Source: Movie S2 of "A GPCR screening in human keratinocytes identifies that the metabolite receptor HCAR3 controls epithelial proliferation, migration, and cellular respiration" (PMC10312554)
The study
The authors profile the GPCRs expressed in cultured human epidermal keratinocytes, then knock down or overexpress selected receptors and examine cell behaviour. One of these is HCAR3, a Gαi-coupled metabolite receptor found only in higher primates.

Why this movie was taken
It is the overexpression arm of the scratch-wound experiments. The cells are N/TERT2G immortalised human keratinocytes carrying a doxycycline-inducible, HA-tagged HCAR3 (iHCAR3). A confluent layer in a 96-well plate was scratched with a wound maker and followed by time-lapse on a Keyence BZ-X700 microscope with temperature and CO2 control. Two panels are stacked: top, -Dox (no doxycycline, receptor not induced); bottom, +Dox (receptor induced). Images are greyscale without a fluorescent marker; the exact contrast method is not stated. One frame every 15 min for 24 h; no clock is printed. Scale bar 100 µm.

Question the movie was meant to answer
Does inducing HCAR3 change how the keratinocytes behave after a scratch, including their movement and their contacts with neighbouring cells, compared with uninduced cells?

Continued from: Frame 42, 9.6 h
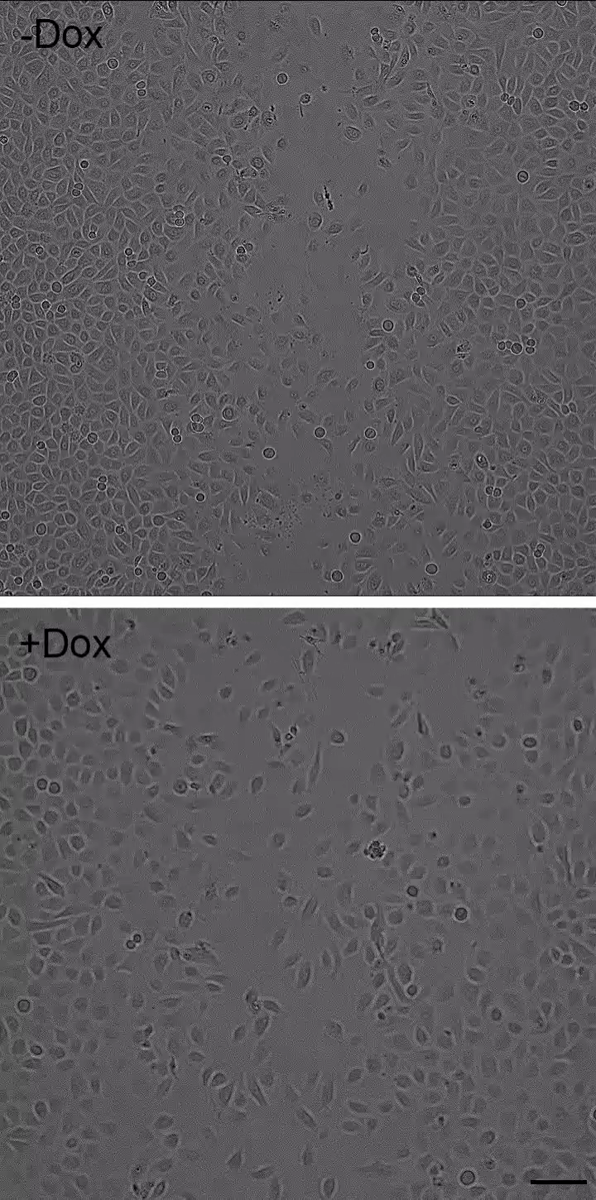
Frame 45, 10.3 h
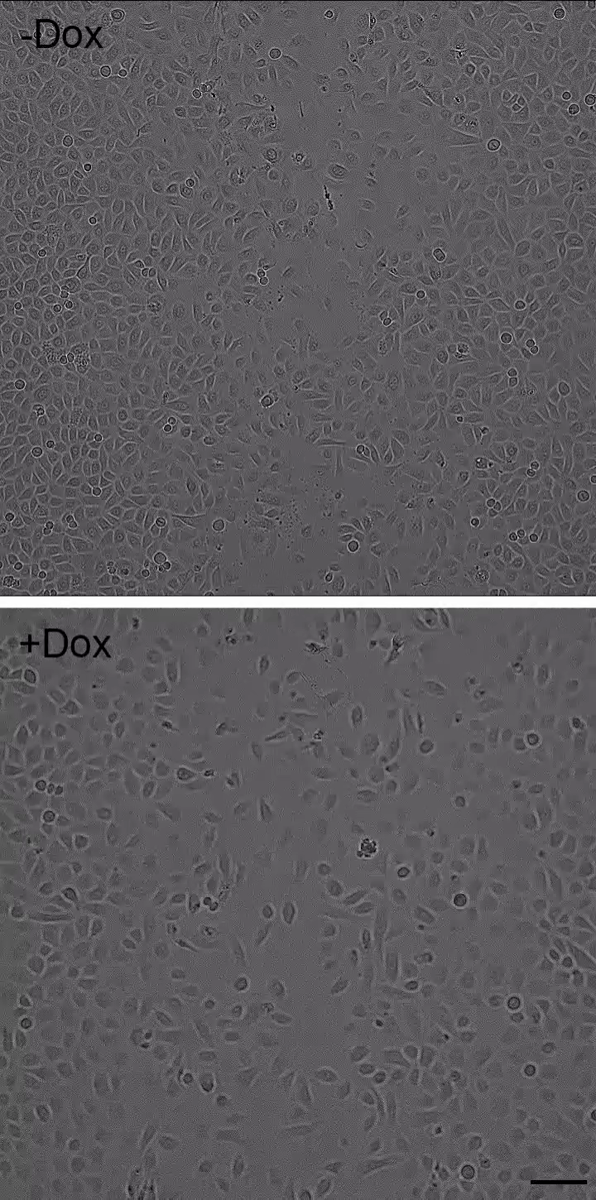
Another induced keratinocyte divides, this time inside the wound, so cells that have left the sheet can still complete mitosis. Left of the wound's centre, a cell lies rounded in place for about 15 minutes and is then replaced by two small, touching round cells, as expected when mitotic rounding ends in cytokinesis. Two cells meeting cannot be fully excluded.

The induced wound still fills without sealing. Slender cells stay aligned along the right-hand margin throughout, longer than the brief alignments seen earlier, so some contacts or shared guidance do persist. Nearby cells keep rearranging, while the cluster ahead of them moves only about 15 µm. The debris that retreated earlier now shifts only about 20 µm inward, and at one point no carrier is clear beneath it. It may therefore have changed cells, which weakens my contact-inhibition reading.

More loose uninduced cells enter the upper gap, while the sheets behind remain packed. Both cultures thus keep infiltrating; the lasting difference is in packing, with density still a confounder.

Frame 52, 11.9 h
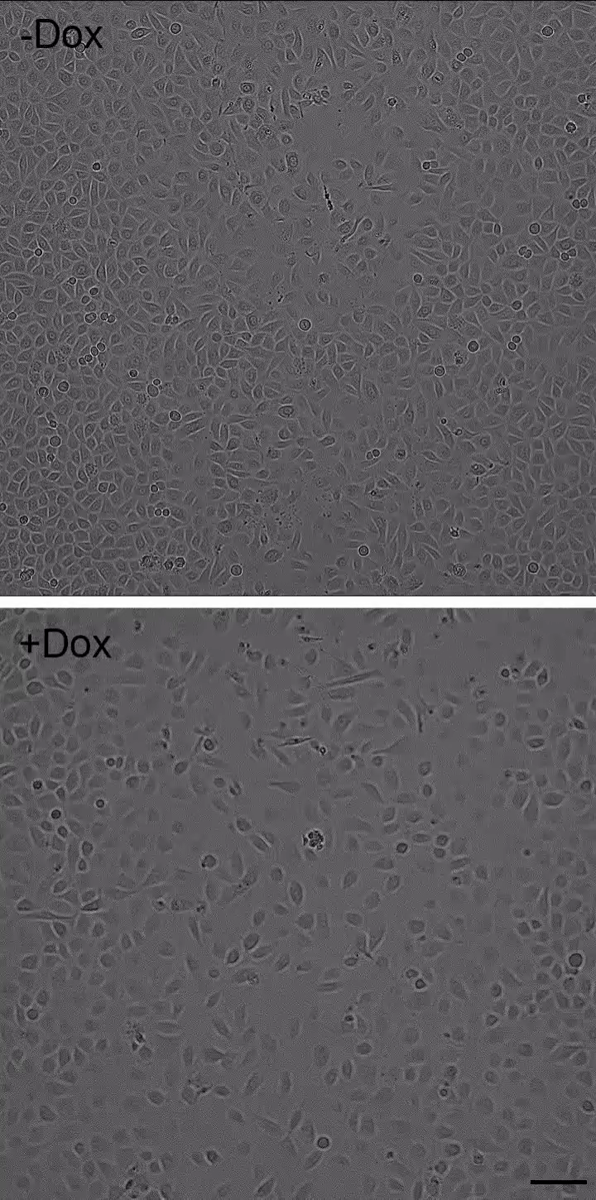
The two cultures now differ in what happens after cells meet: uninduced keratinocytes are beginning to knit into a layer, whereas induced cells fill their wound as separate individuals. Across the middle of the uninduced wound, cells from both sides now lie closely packed with visible borders between neighbours, and bare patches remain mainly above and near the bottom. Advancing sheets probably compress the loose pioneers until junctions can mature.

Induced cells spread more evenly across their wound, yet most keep spaces around them, although softer focus could hide thin cytoplasm there. The slender cells along the right-hand margin disperse within an hour, so that contact or guidance was temporary too. Adhesion is not lost: two spindle-shaped cells joined at a point hold together for at least 40 minutes. The rounded cell followed since 1.4 h finally turns angular at 10.5 h and by 11.2 h lies flattened as one cell, with no visible division. It was therefore neither dead nor permanently detached; late re-adhesion or slippage out of a stalled mitosis, known to accompany squamous differentiation in other work [PMC7370216], would both fit. A normal division also occurs in this sheet, from one round cell at 10.5 h to a touching pair by 11.0 h.

The cluster resumes moving, about 95-100 µm inward at roughly 1 µm/min, so motility persists without closure. HCAR3-Gαi signalling may shorten junction lifetime, but lower density could also delay sealing.

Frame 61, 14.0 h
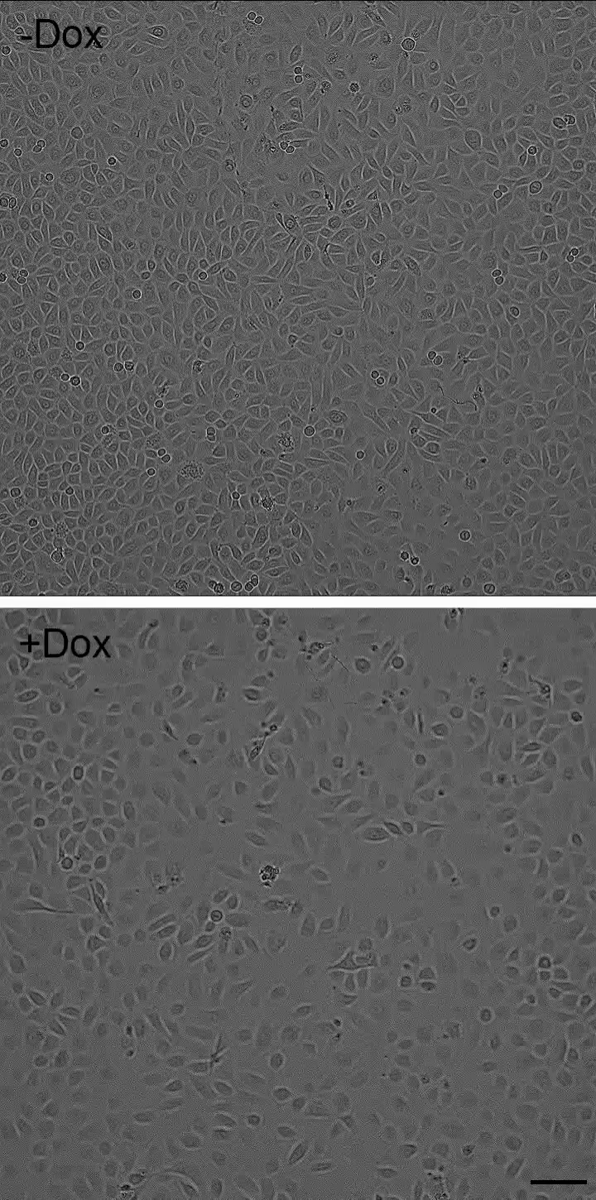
The uninduced keratinocytes are now turning a crowded infiltrate into a nearly continuous layer, while induced cells keep rearranging without sealing. In the uninduced culture, the upper gap that was bare at 11.9 h fills until cells run side to side, leaving only small sparse patches near the top and bottom. Cells in the closing zone remain more elongated than the packed cells behind, so they are probably still migrating as junctions mature.

Induced cells do build longer contacts: a compact group below the debris cluster holds for about an hour, and a star-shaped group beside a stretched cell lasts at least 40 minutes. Yet a bare patch opens to the cluster's right as cells disperse, so these contacts stay local. The cluster crosses about 105 µm toward the opposite side. HCAR3-Gαi signalling may limit junction spread, though low density remains an alternative.

Another induced cell divides in open space: it rounds up at 12.6 h, stays round to 13.0 h, elongates at 13.3 h with two separated masses inside, as in anaphase, and is two adjoining cells at 13.5 h. One daughter flattens at once and the other within about half an hour, so adhesion to the substrate recovers quickly after cytokinesis.

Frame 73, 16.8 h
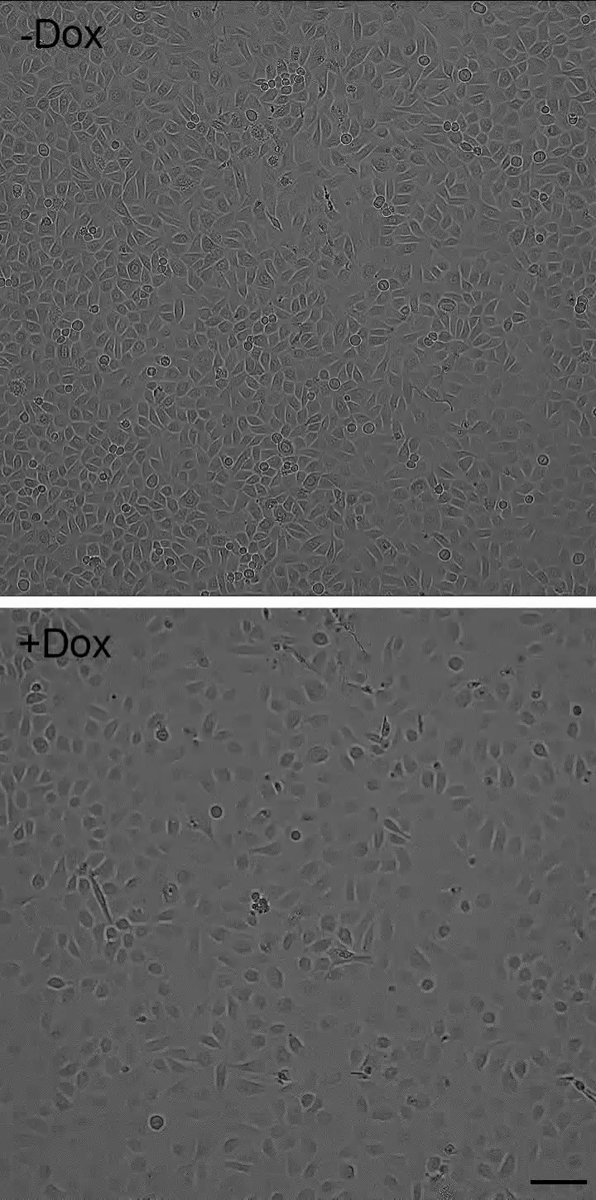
The uninduced keratinocytes have essentially closed their wound, while the induced culture still turns contacts over instead of building a layer. The uninduced culture's last sparse patches near the top and bottom fill in, and the former gap is hard to tell from the sheets beside it. Rounded cells, many in small touching pairs, sit across this layer. At least some are dividing: near its lower edge, one large round cell at 16.3 h is two smaller touching cells at 16.5 h. Closure is therefore being followed by cell addition, although crowding could account for others.

Induced contacts are mixed. A chain of spindle-shaped cells right of centre shortens and breaks up within about 1.5 h, and a group gathering above the debris cluster disperses within half an hour. Yet the star-shaped group stays in place for nearly three hours, so some adhesions last without recruiting neighbours. The cluster drifts only about 55 µm, much slower than before.

The packed induced sheet at upper left also loosens, although softer focus exaggerates this. HCAR3-Gαi signalling may limit junction maturation, but thinning of the sheet to fill the wound, without enough cells, would look similar.

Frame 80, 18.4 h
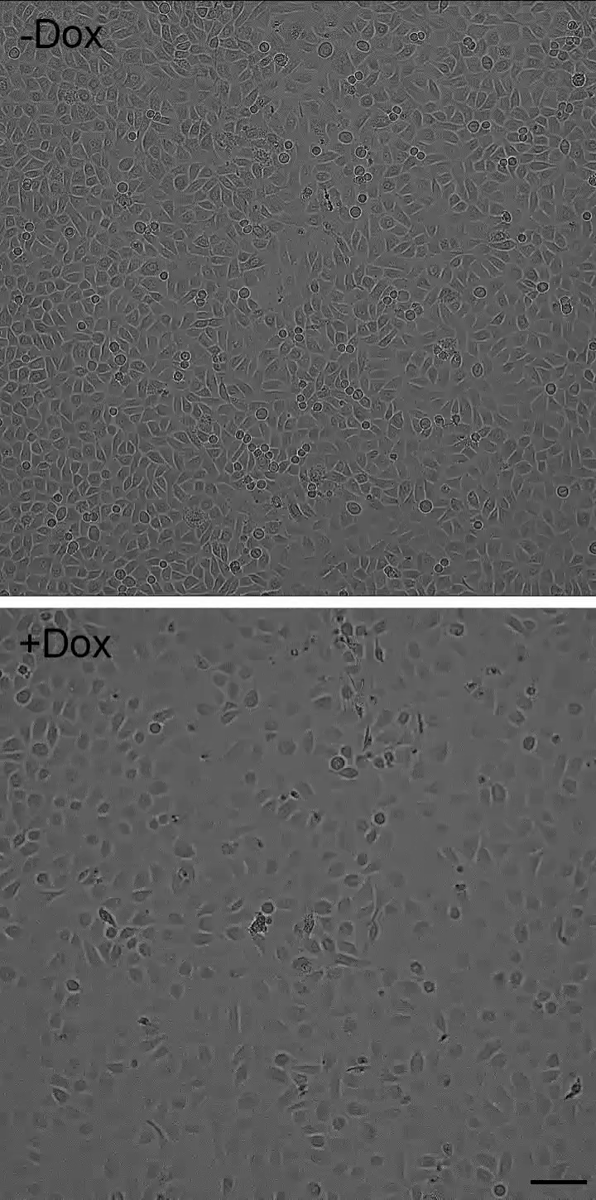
The closed uninduced layer is now adding cells by division. In its lower middle, several rounded cells each show a dark bar across the centre at 17.5 h, as expected of a metaphase plate, and most of these become touching pairs by 17.9-18.4 h. The rounded group gathered there is therefore mainly mitotic rather than cells squeezed upward by crowding, and the layer stays closed as its members round and divide.

The induced keratinocytes also divide and remodel adhesions, but without forming a layer. Near the top of their former wound, a cell rounds in place for at least half an hour and is then replaced by two touching round cells, which no longer stand out 15 minutes later. Another rounded cell right of centre stays single for about 1.4 h, so mitotic delay or poor adhesion are both possible.

The stretched cell on the left keeps its shape for over an hour, then at 18.2 h collapses into a dark body ringed by small blebs, which compacts by 18.4 h. Blebbing with condensation suggests death rather than simple release of an adhesion, though no death marker is present. A compact group remains beside it, whereas spindle cells near the top rearrange quickly. The debris cluster moves only about 35 µm. Sparse packing, and now possible cell loss, still limit attributing the failure to seal to HCAR3-Gαi signalling alone.

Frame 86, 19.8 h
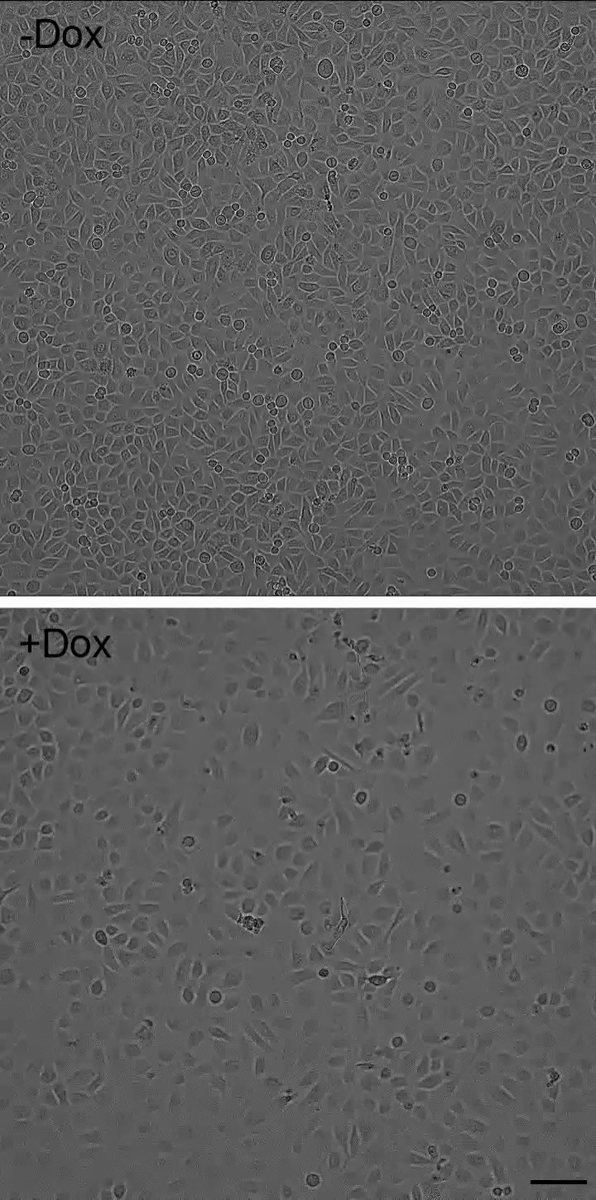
Dividing cells let the induced keratinocytes add to their number, but the culture still does not seal. One cell beside the debris cluster stays round and single until 18.6 h and is replaced by two small touching cells by 18.9 h, strongly suggesting cytokinesis. Another near the top of the former wound probably divides at the same time, since its round body shrinks as a partner appears beside it, though a neighbour already lay close. The products beside the cluster lose their rounded look within about half an hour, probably by re-forming integrin adhesions, whereas near the top one stays round longer. Another rounded cell, right of centre, remains single throughout and drifts about 50 µm, favouring poor adhesion or mitotic arrest over ordinary mitosis.

The dense body left by the collapsed stretched cell drifts slowly without respreading, which supports the reading of death there. Slender cells still align only locally. The cluster moves only about 10-15 µm, so its carrier has probably stalled or lost it. A sharp-edged strip appears beside it within 15 minutes and stays; it may be a dying cell or settled debris.

The uninduced layer remains closed. In its lower middle, new pairs keep forming while earlier ones move apart and flatten, as daughters do when they rejoin a sheet. Lower density still confounds a direct HCAR3-Gαi effect on junctions.

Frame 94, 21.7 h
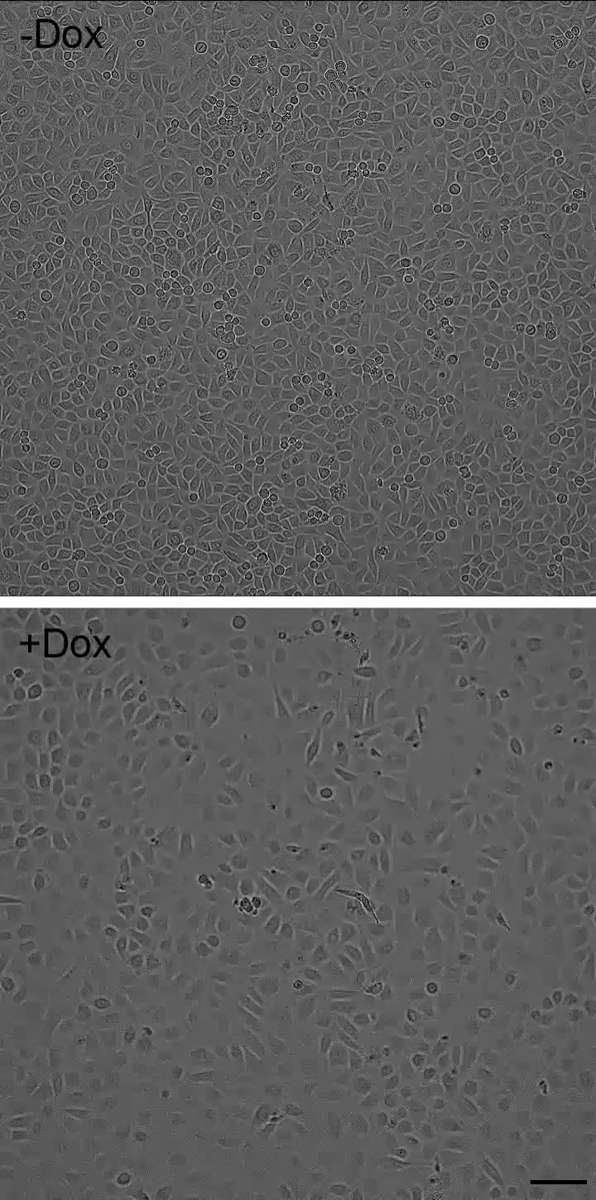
The induced keratinocytes keep dividing and remodelling in place, still without sealing. Two rounded cells right of the wound's centre are each replaced by two touching bodies between 19.8 and 20.0 h, probably cytokinesis. The rounded cell noted earlier stays single and drifts another 60 µm or so, so poor adhesion or mitotic arrest remains likelier than normal mitosis.

The sharp-edged strip thins, bends and swings to a new orientation, so "settled debris" now looks wrong: it is probably a stressed, elongated cell, or material dragged by one. Below it, a dark granular cell shortens, rounds, and becomes paler, with two touching profiles at 21.4 h; detachment, death or division could explain this.

Spindle cells below the debris cluster stay roughly parallel for nearly two hours while lengthening and shortening, so contact or shared guidance can last locally. A bare area persists at upper right.

The uninduced layer stays closed and packed, with scattered groups of rounded cells. HCAR3-Gαi signalling and low density remain unseparated.

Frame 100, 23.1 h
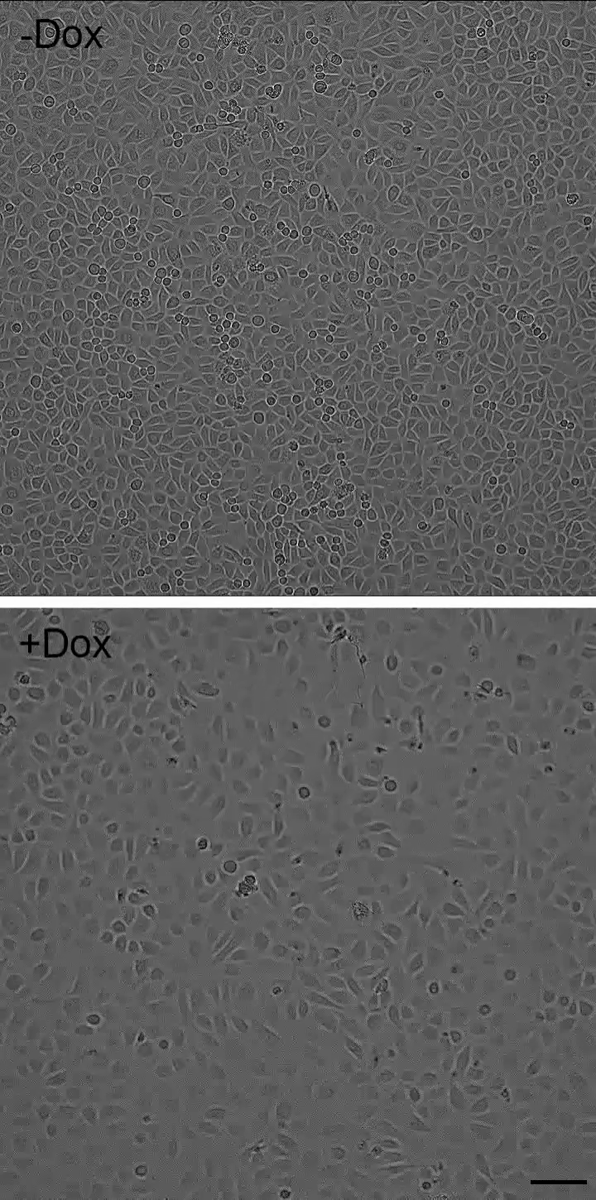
A second induced keratinocyte probably dies as its neighbours keep crawling, so cell loss may join division in setting this culture's density. The strip beside the debris cluster keeps its bent, sharp profile until 21.9 h, collapses into a granular, irregular patch by 22.1 h, then compacts without respreading. This favours the stressed-cell reading over dragged material and resembles the collapse of the stretched cell at 18.2 h. Adhesion failure and actomyosin contraction could shorten it so abruptly, and the granularity suggests membrane blebbing or fragmentation, though no death marker is present.

The long-rounded single cell drifts another 40 µm or so, still undivided. A second cell to its right is round by 22.1 h and stays so, with no cytokinesis visible yet. Slender pairs hold for about half an hour while others nearby rearrange, and the layer does not seal.

The uninduced layer stays closed and keeps proliferating. In its middle, one rounded cell shows a metaphase-like bar at 22.1 h, a cleavage waist at 22.4 h and two daughters at 22.6 h, and a neighbour follows one frame later. The rounded cells gathering again in its lower middle include many such pairs. Two probable deaths cannot be attributed to HCAR3.

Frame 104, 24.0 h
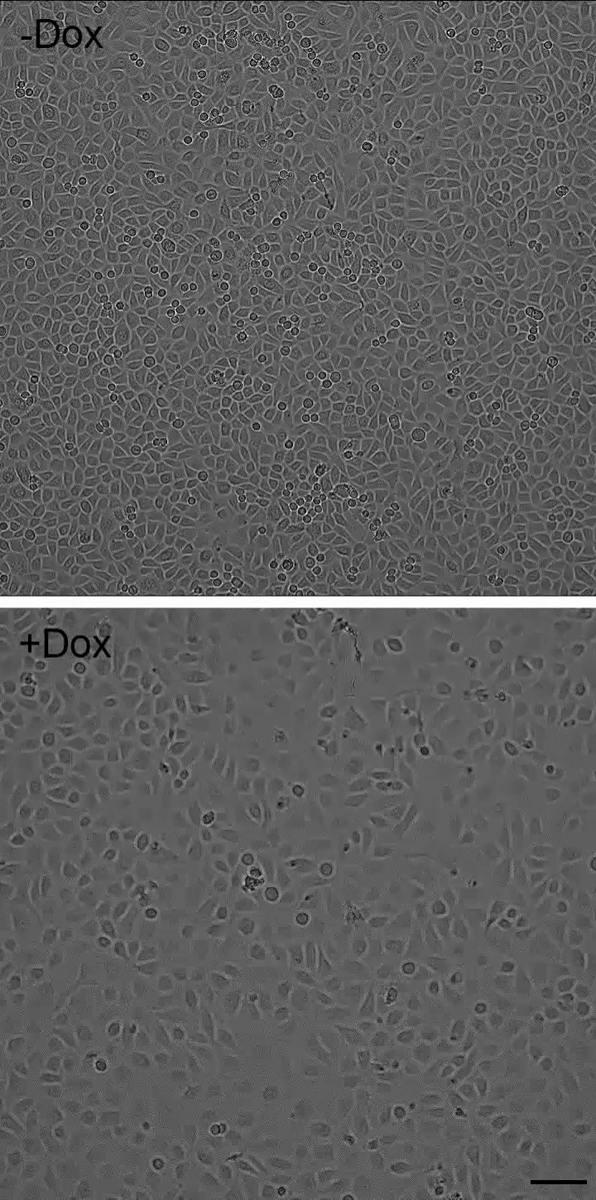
The induced keratinocytes end the day still dividing and exchanging contacts, without sealing. The second rounded cell becomes two touching round cells by 23.3 h and its products flatten within about half an hour, so mitosis is followed by re-adhesion. Another cell, in the lower wound, is round at 23.5 and 23.8 h and a touching pair at 24.0 h, probably by cytokinesis. Several cells around the debris cluster round up after 23.5 h, probably entering mitosis, though the movie ends before they divide. The long-rounded cell barely moves and stays single. The granular remnant right of the cluster loosens and fades without respreading, as expected of a dead cell breaking up.

Uninduced cells remain a closed, packed layer of small polygonal cells with continuous borders. Rounded cells, often in pairs, are still numerous, which is consistent with the divisions resolved earlier. The layer is now about twice as dense as the induced culture, a larger gap than the roughly 1.5-fold difference early on.

Induction thus accompanies scattering and short-lived contacts rather than immobility or division arrest. HCAR3-Gαi signalling may limit junction maturation, but lower density from the outset, probable cell loss and doxycycline itself remain alternatives, and softer focus hides any thin cytoplasm between induced cells.

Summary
Keratinocytes close a scratch by coordinating integrin-based crawling with cadherin and desmosome contacts that hold the sheet together. HCAR3-Gαi signalling could affect both processes. The two cultures start with similar gaps of about 600 µm and show little migration until about 1.6 h, but uninduced cells are already about 1.5 times denser. By 4-5.4 h, cells leave both margins. Uninduced pioneers precede packed, advancing sheets, whereas induced cells are more often spindle-shaped, outrun their followers at about 2 µm/min and scatter widely.

The outcomes diverge after cells meet. Uninduced cells knit together from about 12 h, close the wound by 16.8 h and keep dividing within the closed layer, reaching about twice the induced density by 24 h. Induced cells populate most of their wound by 9.6 h, yet align, part and rearrange without sealing, and their original sheets thin too. Some induced contacts last for hours, so adhesion is not lost. Induced cells divide from 1.6 h to the end, and two probable deaths, at 18.2 and 22.1 h, show that turnover accompanies migration.

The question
Partly answered. Induction accompanies a clear change in collective behaviour: by 5.4 h the induced front is looser, at 9.6 h cells occupy the wound individually, and at 18.4 and 24.0 h they remain separated while uninduced cells form a continuous layer. Induced cells move actively, so failure to seal is not immobility. The frames do not establish faster intrinsic migration: at 4-4.7 h single pioneers in both cultures cover about 75 µm in 45 minutes. In the companion knockdown movie, the control wound fills by about 7 h and the HCAR3-depleted one only by about 15 h, so normal HCAR3 levels may support migration, while excess may loosen the sheet.

Weaker or shorter-lived contacts fit best, but junctions and receptor activity are unseen, and soft focus hides thin cytoplasm between induced cells. One field per condition, lower induced density from the start and no doxycycline control in parental cells leave HCAR3's direct contribution unresolved. In lung cancer lines doxycycline raised E-cadherin (PMC4747360), opposite to loosening, but it also slowed proliferation there.

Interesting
1. The density difference precedes the wound response and then widens, although both cultures divide. HCAR3 induced before the scratch may have slowed proliferation or reduced attachment, or seeding may have differed; later loss and dispersal could add to it. The difference is clear, its cause uncertain. Nuclear tracking, EdU and a caspase reporter, with matched starting density, would separate these.

2. Some induced cells may reverse after contact. Debris apparently carried by one cell advanced, stalled beside opposing cells, then retreated nearly 100 µm by 9.6 h, suggesting contact inhibition of locomotion. Confidence is low because the debris may have changed carriers. Sparse membrane labelling, paired-cell collision assays and pertussis toxin would test reversal and its Gαi dependence.

3. Mitoses gather in the uninduced layer's former wound. Rounded cells there show metaphase-like bars and become pairs at 17.5-18.4 h and 22.1-22.8 h. The control of the companion movie also ends with rounded clusters along its former wound. In mouse skin scratches, by contrast, proliferation occurs in a zone away from the wound (PMC7723264). The divisions are clear, but whether the former wound has more than its surroundings was not measured. Live H2B imaging and phospho-histone H3 mapping against distance would test this, and keratin 10 would reveal any stratification.

